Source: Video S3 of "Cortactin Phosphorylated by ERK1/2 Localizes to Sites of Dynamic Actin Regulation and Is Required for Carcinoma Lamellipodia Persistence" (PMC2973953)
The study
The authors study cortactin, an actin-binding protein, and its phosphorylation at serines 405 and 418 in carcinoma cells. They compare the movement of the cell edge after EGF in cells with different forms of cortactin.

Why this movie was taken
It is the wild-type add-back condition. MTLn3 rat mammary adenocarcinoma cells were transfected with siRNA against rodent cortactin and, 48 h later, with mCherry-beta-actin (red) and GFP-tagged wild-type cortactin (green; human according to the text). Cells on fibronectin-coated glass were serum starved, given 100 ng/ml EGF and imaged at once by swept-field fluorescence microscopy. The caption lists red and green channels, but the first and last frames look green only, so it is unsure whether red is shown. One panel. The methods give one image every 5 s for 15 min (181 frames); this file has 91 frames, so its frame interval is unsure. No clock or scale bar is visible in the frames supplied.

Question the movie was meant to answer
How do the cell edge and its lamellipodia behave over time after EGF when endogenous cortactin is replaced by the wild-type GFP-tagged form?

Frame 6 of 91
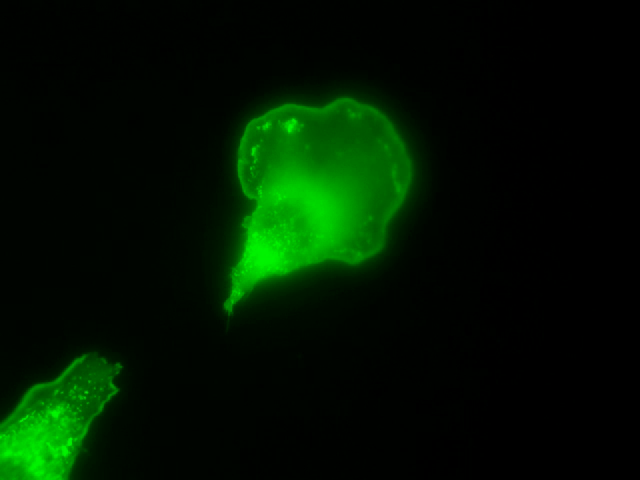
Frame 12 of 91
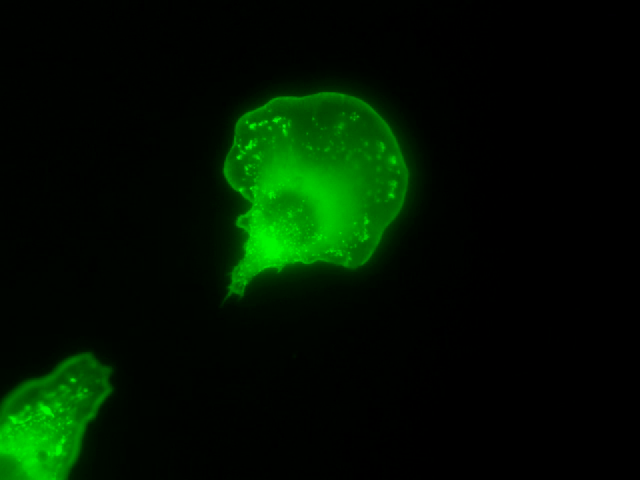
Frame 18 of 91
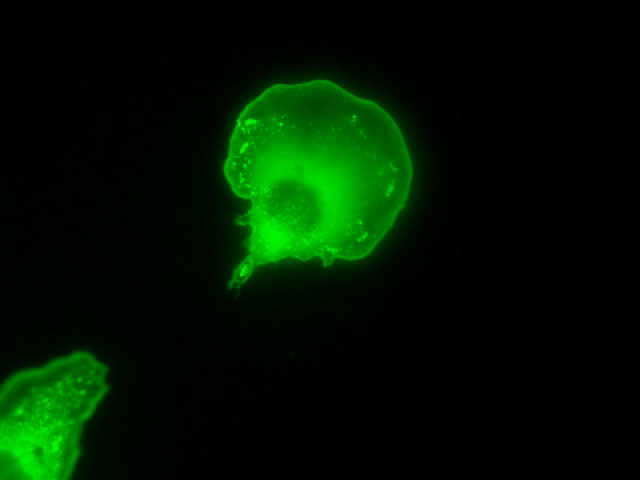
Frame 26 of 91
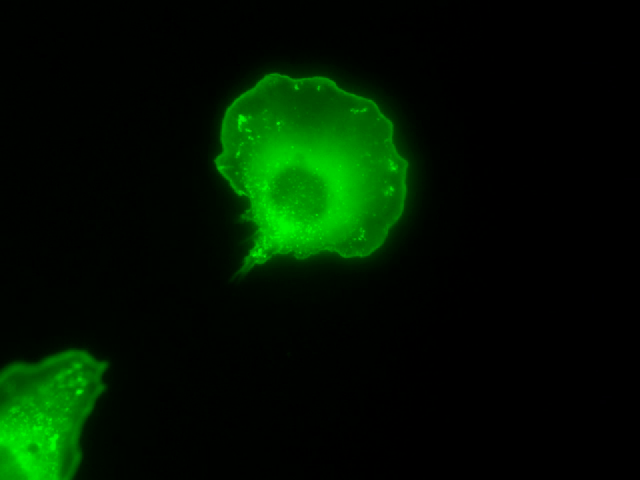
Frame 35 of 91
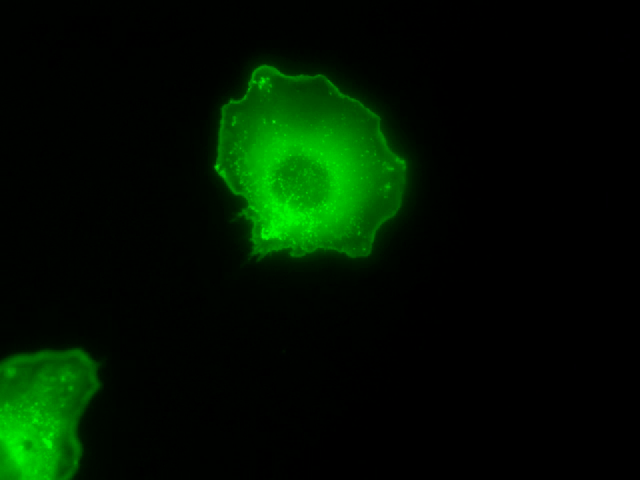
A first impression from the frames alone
Small cortactin puncta seem to spread from rear to front as the tail collapses. Seen: in frames 6-21 the fine puncta lie mostly in the tail, the rear body and the rear half of the nuclear region. By frames 29-47 they cover the whole nucleus and surround it. From about frame 55 many gather in a band behind the top edge. The tail's cortactin-rich mass merges into the body in frames 29-39, during the middle step. Inference: tail material (endocytic carriers, dismantled actin foci or membrane) may be recycled forward, which would link rear retraction to supply of the front. Established: cortactin is found on endosomes and EGF triggers receptor endocytosis. Focus clearly changes early, so a plane sweeping through separate fixed populations is the main alternative.

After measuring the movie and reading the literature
Cortactin spots fill the front without visible transport
In one cell after EGF, small cortactin spots that at first are densest towards the rear later fill the whole cell body, but the rear keeps gaining spots and no general forward flow is seen, so most seem to form, or come into view, where they are.

The decisive tests, z-stacks, an endocytic marker and photoconverted tail cortactin, cannot be run from this file. What follows concerns one cell.

In a carcinoma cell rescued with GFP-cortactin, fine spots seem to pass from tail to front after EGF. The order of filling is partly real; the proposed transport is not supported. The front half of a ring around the nucleus goes from 8 puncta at frame 19 to 47 at frame 31 and 70 at frame 61, while the rear half stays at 59-69. But at frames 8-13 the lamella already holds many puncta, and the front half-ring first loses spots, then regains them.

If the rear supplied the front, the rear should lose puncta and the front should show forward flow. Puncta behind the nucleus instead rise from 29 to 94. During filling, frames 20-50, the texture ahead of the nucleus shows no displacement per frame while the nucleus advances; the same measurement detects imposed shifts. Earlier, in frames 8-19, it did move forward with the nucleus, but front counts were falling. New tracks become more frequent at the far rear and just ahead of the nucleus, not in every zone. My individual tracking failed its injected-spot control, so rare or fast carriers, and reuse through the cytosol, stay open.

Focus is the serious rival. In frames 1-8 the sharp zone passes from lower left to upper right, along the axis of the claimed spread. From frame 9 to 67 the outer front edge stays equally sharp, which argues against simple drift. Yet the front nuclear rim sharpens from 10.6 to 5.9 px, front spots are least sharp at frame 19, and the rear edge also sharpens later. Artificial blur removes front spots but too many rear ones to reproduce frame 19, so any focus effect must be local. I favour formation in place during retraction (0.5) over changing geometry or focus (0.38); transport gets 0.1. Which membrane carries the spots, and why they appear, is untested.

The mutant movie S4 shows no comparable filling, but it has no tail collapse; S1 and S2 show actin only. The paper's Figure 7 uses the live cells for edge kymographs, and its text mentions puncta as presumed vesicles. The nearest paper opened places cortactin on EGF-containing vesicles, including at the ventral surface. What remains new is the fall and refilling of the front in one cell, and focus may explain it.

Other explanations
1. Focus or cell-geometry change reveals puncta already present; 0.38. For: the three sharpness changes above; in f1-8 focus passes from lower left to upper right, the direction of the claimed spread (second cell's edge 5.3 to 6.9 px, front edge 9.2 to 4.9 px); blurring f49 by 1.5-2 px gives a front count of 15-5, like the 8 at f19. Against: that blur also cuts the rear from 63 to 33-14, whereas f19 has 59, so it must be local; the outer front edge stays sharp; spot sharpness in the front ring does not climb steadily after f25 (1.3 to 1.5-1.7).
2. Forward transport of tail puncta; 0.1. For: order of filling; tail material merges into the rear body; rear tracks and nuclear-region texture move forward. Against: rear counts grow; no bulk flow ahead of the nucleus in f20-50; long net moves relative to the nucleus were 1 forward and 16 backward (no injection). Weakness: of 12 injected moving spots, the tracker gained at most 4 above background and usually none, so '0 tracks cross forward, 3 backward in f20-35' is not evidence. A minority of carriers, fast carriers or recycling through the cytosol remain untested.
3. Detector or display artefact; 0.02. Against: visible by eye, holds at three thresholds, 495 tracks of at least 10 frames versus 1 in a rotated control.

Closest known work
Nearest opened: PMC3431376 (passages). Same: EGF-treated carcinoma cells; cortactin and ACK1 on EGF-containing vesicles, including at the ventral surface. Differs: confocal immunostaining, no filling order along the cell axis. It cites Cao 2003, Kaksonen 2000 and Merrifield 2005 for cortactin at coated pits and endosomes (not read; Cao unavailable). What is left as new is only the fall and refilling of the front half in one live cell.
PMC7889693 (passages): EGF drives cohort, dynein-dependent movement of APPL1-EGF endosomes to the perinuclear region within ten minutes. Same: EGF, minutes. Differs: inward direction, other marker.
Not opened, search entries only: PMC5511353 and PMC13012621, clathrin plaques needing Arp2/3, and a model of flat clathrin lattices that grow after EGF; PMC3507630, integrin recycling to the back of invading cells.

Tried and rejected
Track crossings of the nucleus: the injected-spot control failed, not used as proof. Whole-field edge sharpness (stopped with an error on the second cell) replaced by sector widths. An 80-to-15 edge width did not detect the visible defocus of f1-6 and was dropped. Second cell as a repeat: leaves the field and is soft. S4 quadrants: no front-filling trend; lower-left quadrant varies 48-80 and fine contrast falls from 8.0 (f13) to 4.9 (f91). Searches on membrane tension gave no direct match. Not run: z-stack, marker or photoconversion tests, impossible from this file.

